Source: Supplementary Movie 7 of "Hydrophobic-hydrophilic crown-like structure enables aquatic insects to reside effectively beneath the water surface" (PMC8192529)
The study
The authors study larvae of Dixa longistyla (Diptera: Dixidae), which live just below the water surface with the ventral side facing it. The ventral side of the hind segments carries five crown-like structures bearing hairs ("crowns"). They examine the crowns' structure and wettability, and test their role in holding position and swimming.

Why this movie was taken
It is one of the pull-off experiments. A living, untreated larva starts with its crowns at the water surface. Its body is fixed to a metal clip with double-sided tape and pulled perpendicularly down into the water by a micromanipulator, at a stated constant speed of 30 µm/s. This is a side view of one crown; a companion movie shows all five. It is ordinary light video, single panel, with no fluorescent markers, so colours are only natural colour and lighting. No clock, scale bar or labels are visible in the frames supplied; frame interval, playback speed and scale are not stated.

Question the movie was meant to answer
How do the crown and the water surface behave as the crown is pulled downwards?

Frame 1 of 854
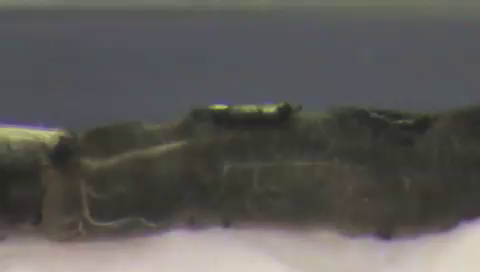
The larva of Dixa longistyla lives just beneath the water surface, belly up, and this side view shows the end of its hind body with its ventral side uppermost and its back against the pale support below. Pale, branching lines inside the trunk are probably tracheae, whose air filling scatters light; dixid larvae are generally described as drawing air through spiracles near the tail, so staying at the surface also keeps them breathing.

The central segment carries the crown in best view, a low, dark rim, probably its hair fringe seen edge-on, around a bright strip; a dark tuft and a small projection stand at its headward end. The bright-topped block on its other side is not another crown but the base of the tail: the companion five-crown movie shows the same silvery cone ending in a point, with the same tracheal pattern beside it. The crown in view is therefore the hindmost one, and the next crown lies headward. A crown can hold on only if water wets some parts and is kept off others, so that the contact line is pinned and surface tension resists displacement. The downward pull asks whether that line holds, whether the hairs bend, and whether air is carried under or the crown floods.

For now, the crown looks intact and undeformed, with its rim nearly level. The bright strip could be light reflected from an air-water boundary or from wet cuticle. The meniscus cannot be traced, so one frame does not tell whether the crown is at the surface or still below it.

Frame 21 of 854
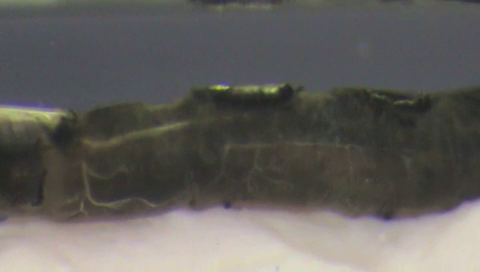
The larva is being carried up toward the water surface, not yet pulled down from it. Its trunk, crowns and tracheae rise together without bending or a swimming stroke, so the clip is probably doing the moving rather than the muscles. As the body rises, an upside-down counterpart of the crown comes down into view above it. This is best explained as its reflection in the underside of the water surface, and the two converging rules out a mere camera shift.

The crowns therefore start submerged, with water between them and the surface, which should lie midway between crown and reflection. The crown's bright strip cannot be the free surface itself. It may be air already held within the hair fringe, where repellent surfaces would keep water out, but a glint off wet cuticle remains possible. The rim keeps its shape, as expected before contact, when no meniscus pulls on it.

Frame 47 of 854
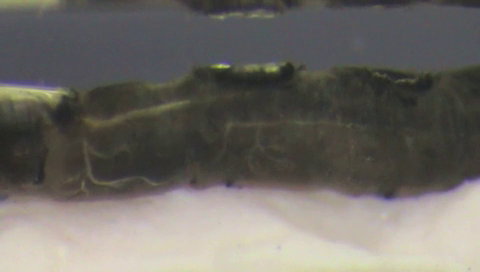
The larva is still being lifted toward the surface and has not yet touched it. Crown, trunk and tracheae rise steadily with the support, with no stroke, peristaltic wave or bending, so this looks like passive carriage. The crown and its inverted reflection have closed about a third of the distance between them, and more of the neighbouring segments now appears in the reflection. The reflection descends less than the crown rises, so the camera or the water level has probably shifted slightly too.

The crown's rim and bright strip keep their shape, which suggests no meniscus is yet loading the hairs. The strip also appears in the reflection, so it shines both toward the camera and upward. That would suit a thin layer of air in the fringe, but bright wet cuticle could do the same. Contact should tell more: water-repellent parts of the crown would be expected to open to the air abruptly, whereas a fully wetted crown would probably stay covered by a water film.

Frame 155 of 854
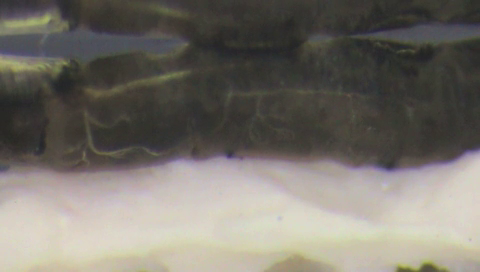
The crown has now joined the water surface, the starting position for the pull, which has not begun. It rises ever more slowly until its rim meets its own reflection, then its appearance changes abruptly: the bright strip first becomes a closed, ring-like glint and soon darkens. The gap closes somewhat faster than the slow lift would predict, so the thin water film over the crown probably ruptured and the contact line retracted to the fringe. That quick change suits a water-repellent crown interior opening to the air. The lost glint would fit the disappearance of an underwater air layer's boundary, but a change in lighting angle as the meniscus forms could also remove it.

Water still separates the neighbouring segments from their reflections, including the next crown, so here only the central crown is seen attached. The trunk and tracheae keep their shape, and the lift has nearly stopped, suggesting the clip, not muscle, set the approach. Attachment now looks steady, but its strength is untested.

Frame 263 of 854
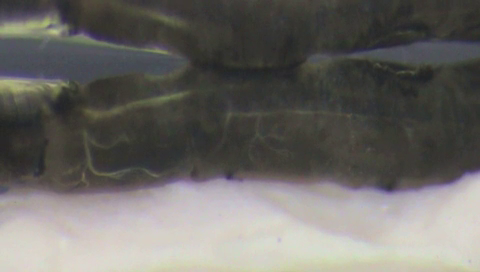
The pull has begun, and the crown holds on to the water surface and draws it down. The trunk, tracheae and support move down together, barely at first and then faster. The crown's dark contact zone goes with them, about as wide as before, so the contact line is probably still pinned at or near the fringe.

Over a flat, fixed surface, the larva's reflection would rise as the body sinks. Here it also descends, but less than the body, while the water gap over the neighbouring segment widens and tapers toward the crown. This fits a shallow dimple with the crown at its bottom, although a camera or water-level shift may add to the descent. Surface tension around such a dimple would pull upward on the crown, more strongly as its wall steepens.

The fringe shows no clear collapse or folding, and I see no flooding or separate bubble. The tracheae keep their arrangement without a stroke, so the hold appears passive, depending on wetting and hair stiffness rather than muscle.

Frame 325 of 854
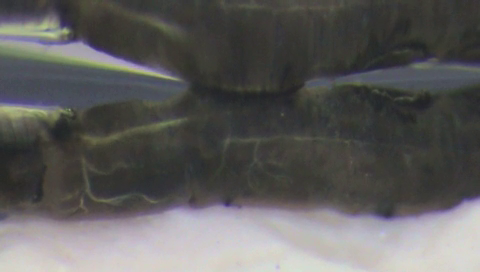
The crown still holds, and the water surface is being pulled into a deeper, steeper dimple as the larva sinks at a nearly steady rate. The contact zone descends almost as far as the tracheae beneath it and stays about as wide, so the contact line probably remains pinned at the fringe rather than sliding inward. The dimple is not symmetrical. On the tail side the tail's reflection hardly moves, whereas on the head side the reflection of the next crown sinks about two-thirds as far as the body. Since a reflection stays still only if the surface sinks about half as fast as the object, the surface is drawn down on both sides, but much more toward the head, even though that next crown is not attached. A shift of camera or water level alone would not produce such a difference. The reflected trachea above the crown also appears much farther from it than the real one lies below, as a curved mirror would show.

The contact zone now bows down more in the middle. Surface tension may be drawing the outer hairs upward, but individual hairs are unresolved and perspective could contribute. The trunk shows no stroke and little or no stretching, so body, fringe and meniscus are still moving as one, without visible flooding or detachment.

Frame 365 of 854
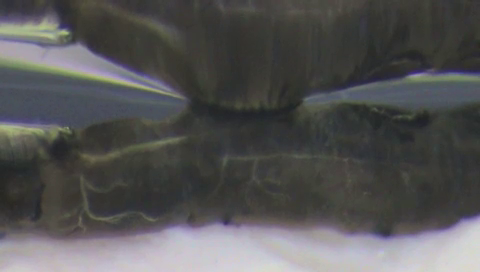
The crown keeps its grip while the dimple deepens, and its hair fringe now seems to show how. Short dark points have gradually become visible along the contact zone, directed upward from the rim. They are probably hair tips held up against the steepening meniscus, though some may be reflections of hairs in its wall. Hairs pulled upright this way would keep the contact line at the crown's margin, and their stiffness would resist folding inward as surface tension pulls harder.

The contact line shows no clear slip: the contact zone sinks as far as the trachea beneath it, nearly keeping its width and downward bow. The dimple remains lopsided. The tail's reflection barely descends, while the reflection of the unattached next crown follows the body more than halfway, so the surface on the head side is being dragged down well beyond the crown itself. The unchanged distance from trachea to crown suggests that the meniscus is yielding rather than the body wall. The next crown remains submerged with its bright strip intact, and I see no active stroke, flooding, closure or detachment.

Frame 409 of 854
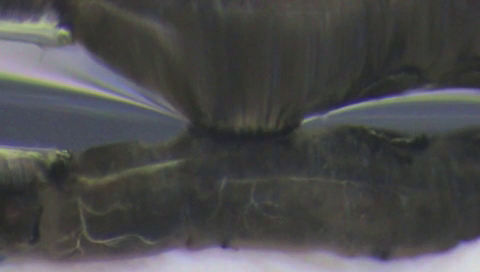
The crown still holds at a steady pull, and the dimple takes up the added depth. The contact zone sinks about as far as the tracheae and the submerged neighbouring crown. The tail's reflection hardly moves, while the neighbouring crown's reflection sinks roughly two-thirds as far as the body. The crown therefore stays locked to the body, and the extra deformation is in the water surface, whose flanks now rise more steeply on both sides, with the head-side flank carried down farther overall.

The hair fringe is more distinct, with several dark, nearly upright lines rising from the rim and paler gaps between them. The hairs have probably been drawn further upright by the meniscus, like stays around an open cup, but a steeper wall could also stretch their reflections upward, so the apparent lengthening does not measure bending. They do not visibly converge over the crown, and the contact zone narrows little if at all, so pinning near the margin still fits. A steeper meniscus directs more of its tension upward, so the load on the fringe is probably still increasing. I see no slip, flooding, closure or muscular response.

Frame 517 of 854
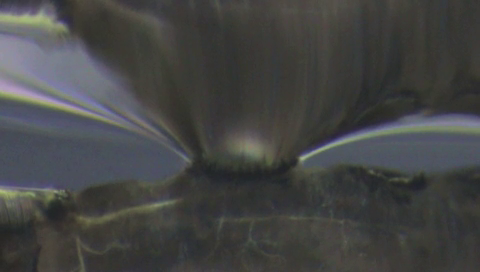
The crown still holds, and the air-filled dimple above it keeps deepening, although the descent slows partway through this interval to roughly 60% of its earlier rate. The clip's stated speed is constant and body and crown slow together, so this is probably a change in camera position, playback or clip speed rather than a response of the larva. The contact zone, tracheae and submerged neighbouring crown sink almost equally. The tail's reflection rises slightly, while the neighbouring crown's still sinks, so the dimple stays deeper on the head side. The contact zone loses only a few percent of its width, so the contact line probably remains pinned near the fringe while the meniscus steepens, especially on the flanks.

The fringe now shows as a row of short dark teeth around a shallow bowl, its ends slightly raised. Outer hairs have probably been drawn upward, resisting the inward bending that would let water close over the crown. The longer streaks seen earlier fade as a bright patch grows just above the fringe, so they were probably partly reflections in the dimple wall.

That patch grows gradually and has no closed outline. It is best explained by the steepening air-water wall redirecting light, and does not by itself show a trapped bubble. I see no flooding, closure or active stroke.

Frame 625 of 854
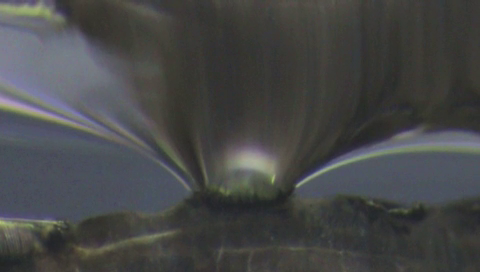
The crown still holds, but its hair fringe now seems to be yielding slightly as the air-filled dimple deepens. Over a near-steady descent, both ends of the contact zone draw inward a little, narrowing it by roughly 5%, and sink slightly less than the tracheae and submerged neighbouring crown. This fits marginal hairs being pulled upright and tipped inward by the meniscus, with the contact line still carried on them. A small inward slip could look similar, because single hairs are not followed. Their stiffness would be resisting closure, and the mouth remains wide.

The bright patch has become an arch well above the fringe, with a clearer area growing beneath it. The lowest dimple wall has probably become too steep to reflect light totally, so the camera begins to look through it into the air cavity and perhaps at the far fringe. This fits its gradual upward growth better than a newly enclosed bubble. I see no flooding, detachment or muscular stroke.

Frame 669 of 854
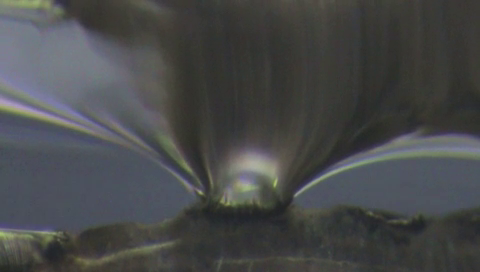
The crown still holds the surface, but its grip has begun to give way on one side. The larva keeps sinking steadily, and for most of the interval the meniscus stays at the margin. Then, on the side facing the tail, the edge of the meniscus shifts inward in a quick step between frames 659 and 661, leaving dark fringe outside it in the water. The opposite, headward edge sinks with the body and barely moves inward, so the visible mouth narrows by roughly a tenth.

Either the outer hairs on that side tipped inward with the contact line on their tips, or the line jumped to hairs farther in. The suddenness favours a local slip or buckling over smooth bending, but single hairs are unresolved. The line then appears to hold at its new position, so the failure is partial.

A bright spot in the clear area beneath the arch grows slowly at first and brightens abruptly with the slip, so the meniscus wall probably changed its angle at that moment; it need not be a separate bubble. I see no closure, obvious flooding of the interior or muscular stroke.

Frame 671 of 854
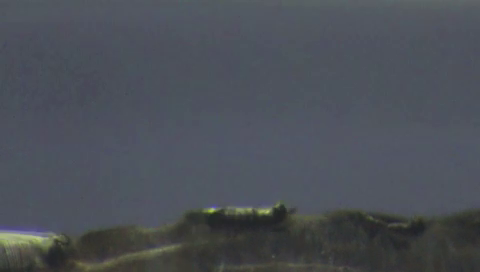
The crown has lost the water surface. Within two frames, against hundreds for the slow stretching, the whole dimple vanishes and leaves water above the crown, so the surface has sprung back out of view. The partial slip just before may have started this failure: with a steep meniscus, losing the margin on one side would load the remaining fringe more heavily. Rupture itself is too fast to show whether the hairs folded inward and pinched off the air, or the contact line swept across them.

The body recoils too. The trunk just headward of the crown drops by about a twentieth of the crown's length, the tail and the submerged neighbouring crown by somewhat less, and the headward end of the view only slightly. The pull over two frames is far smaller than this, so the meniscus had been bending the trunk upward around the crown, and the trunk springs back when unloaded. No swimming stroke accompanies it.

The crown returns at once to a low, dark rim around a bright strip, much as before contact, with no domed bubble. A glint lost on joining the air and regained on submersion strengthens the reading of a thin air layer kept within the fringe, though wet cuticle under changed lighting remains possible. The rim looks largely intact; the dark tuft at its headward end was already there before contact, so it is not a mark of the release.

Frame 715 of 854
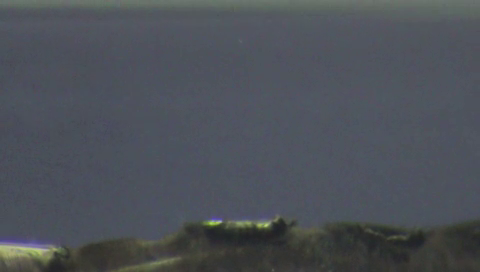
The crown is now fully submerged, and the larva keeps sinking with its support at a nearly steady rate, slightly faster than just before release. After the sudden recoil, the trunk around the crown settles only a little more in the first few frames and then crown, neighbouring crown and tail descend together without a stroke. The strain that the meniscus had put into the trunk was therefore small compared with the depth of the dimple, and nearly all of it was given back at once.

The crown's bright strip persists along its length, with no visible shrinkage, doming or escaping bubble. If it marks air, the fringe is holding a thin, stable layer that water does not displace over this interval, ready to rejoin the surface; persistence alone cannot exclude shiny wet cuticle. The patch nearest the slipped side sharpens slightly, probably from changing light or focus.

The dark tuft and small side projection look as they did before contact, and the rim shows no progressive collapse. A pale band at the upper edge widens and narrows several times after release, as the reflection of a still-rocking water surface might.

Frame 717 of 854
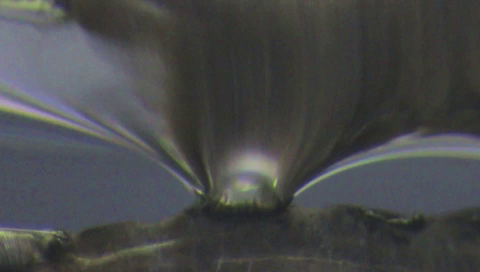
The crown has not regained the surface; the movie has almost certainly cut back to the loaded state shortly before release, probably to replay the failure. A fully stretched dimple appears in a single frame, while body, tracheae and neighbouring crown all jump higher together, to where they stood a few frames before release. Real reattachment would need the larva to rise, meet a flat surface and break the water film, and then be pulled down again. Frame count therefore no longer tracks the pull continuously.

The replayed view again shows the air cavity held open by the fringe, with short hair-like points standing around its mouth and steep meniscus walls meeting its ends. On the tail side, where the edge slipped, dark fringe lies outside the meniscus, so this moment comes just after the partial slip. At the headward end, dark hairs still reach the contact line; they are probably the hairs that form the tuft seen whenever the crown is submerged. This comparison supports hairs bearing the meniscus load, but shows no new detachment or recovery.

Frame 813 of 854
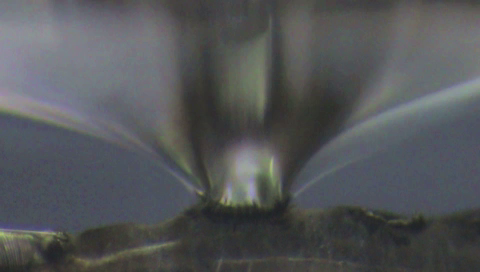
The crown still holds its contact line in this replay, but the water surface around it abruptly rearranges, so failure of the dimple seems to begin beyond this fringe. The replay runs in slow motion, about twenty times slower than the first pass, with each recorded image held for about ten frames; the rearrangement occupies one such image. In it, the headward flank no longer crests and levels off away from the crown but climbs steadily, while the tail-side flank changes far less. A faint line stays where the old flank met the mouth, so the image probably blends moments of a rapid recoil within one exposure.

The earlier shape suggests that something out of view toward the head, possibly another crown, was also pulling on the surface and has just let go. The headward end of the trunk in view dips slightly in this same image, while the tissue around the crown does not, as expected if load left that end first. This would shift extra load onto the central crown, and it fits the dimple having been deeper on the head side. In the companion movie, crowns do let go one after another along the body, there starting at the tail. Blur from this crown's own release is the alternative, but its mouth keeps its width and short hair-like teeth still stand around it. The brighter, taller patch above fits light redirected by the altered wall.

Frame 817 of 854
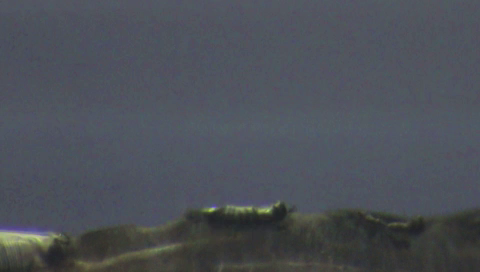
The crown loses the water surface again in the replay, and this time the order is clearer: the surface beyond it rearranged while the fringe still held, and the crown let go by the next recorded image. This supports a cascade in which a neighbouring attachment out of view toward the head, possibly another crown, fails and throws its load onto this one. The partial slip on the tail side probably weakened the hold, but may not have been the final trigger. The release itself is still unresolved, so inward folding of hairs and a sweeping contact line remain possible.

The trunk recoils with the crown: the tissue beside it drops by about a twentieth of the crown's length, the tail, tracheae and neighbouring crown by less, while the headward end, which dipped one image earlier, moves little more. Both the water surface and the body had therefore been stretched or bent by the pull, and the body gave way in the same order as the surface. The upright hair-like teeth give way to a low rim with the bright strip restored and the tuft at the headward end, as before the crown ever met the surface. That suits hairs springing back as the meniscus load vanishes, with a thin air layer probably kept among them and no visible domed bubble.

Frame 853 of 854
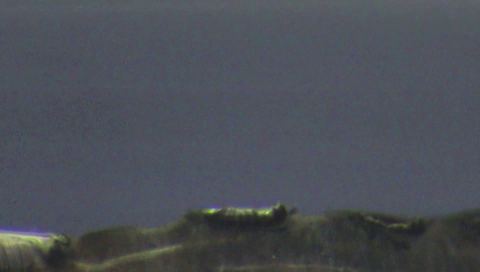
The crown stays submerged after letting go, while the water surface probably still rocks from the recoil. A pale band covers the upper edge for a single recorded image and is almost gone in the next, as a passing ripple or fast oscillation would make it do, though a lighting change is possible. The crown, tracheae and neighbouring crown sink slightly further together, in steps that shrink toward the end of the interval, so the trunk is probably finishing its own recoil on top of the slow pull.

The fringe shows no gradual recovery: it took its low shape by the first image after release and now holds it, so most of its elastic relaxation was fast even in slow motion. The tuft and side projection persist as they were before contact, so they reveal no damage from the release. The bright strip neither shrinks nor domes, compatible with a thin retained air layer, but shiny wet cuticle is still not excluded. No stroke appears, so the muscles need not have contributed to the release.

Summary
The larva's hindmost crown holds the water surface passively, probably because its hair fringe pins the air-water contact line and resists inward folding under surface tension. No frame interval is given, so times are frame numbers. The clip lifts the submerged larva, and the crown joins the surface abruptly at frames 115-121, probably as a water film ruptured. By frame 263 the pull has begun. The crown draws the surface into an air-filled dimple that deepens through frame 669 and is drawn down more on the head side than on the tail side; the descent slows after about frame 440. Short upright hairs line the dimple's mouth by frame 517. The mouth narrows slightly by frame 625, then its tail-side edge shifts inward at 659-661. By frame 671 the crown has released and is low-rimmed and submerged, and the trunk, which the meniscus had bent slightly upward, drops back. Frames 717-853 almost certainly replay the failure about twenty times slower.

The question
As the crown sinks, it keeps hold of the surface and pulls it into a steep-walled, air-filled dimple whose mouth stays at or near the fringe (263-625). The fringe stands upright and probably tips inward slightly. One edge then yields (659-661) and the surface snaps away (669-671, replayed at 807-817). The crown regains nearly its original shape, with no large bubble (715, 853). The movie answers clearly that the surface deforms and then detaches suddenly, and that the water surface takes up most of the deformation and the trunk a little. It answers only partly how: single hairs are unresolved, so folding with pinch-off cannot be told from a sweeping contact line, and neither force nor retained air is measured.

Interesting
First, the crown's bright strip disappears on joining the air (117-121) and returns on release (671). It could mark a thin air layer that readies the crown to reattach; a silvery sheen is characteristic of such layers on water-repellent surfaces (PMC5453153). Moderate confidence; wet cuticle could also shine. Degassed water, raised pressure or a wetting agent should remove an air layer's glint.

Second, crowns may share load and fail in a cascade. The headward flank rearranges while this crown still holds (807-815), and the headward end of the trunk dips then, before the trunk at the crown drops (817). In the companion five-crown movie, crowns also let go one after another, but starting at the tail. Moderate confidence for a cascade, since the other attachment here is out of view. High-speed views of all crowns with force recording, or removing single crowns, would test it.

Third, the fringe recovers its low shape by the first image after release, and the trunk springs back by about a twentieth of the crown's length, suggesting that elastic hairs and a compliant body survive overload. Moderate confidence. The end tuft and projection are already present in frame 1, so they are not damage from this release. Repeated pulls with high-resolution imaging would reveal damage or fatigue.

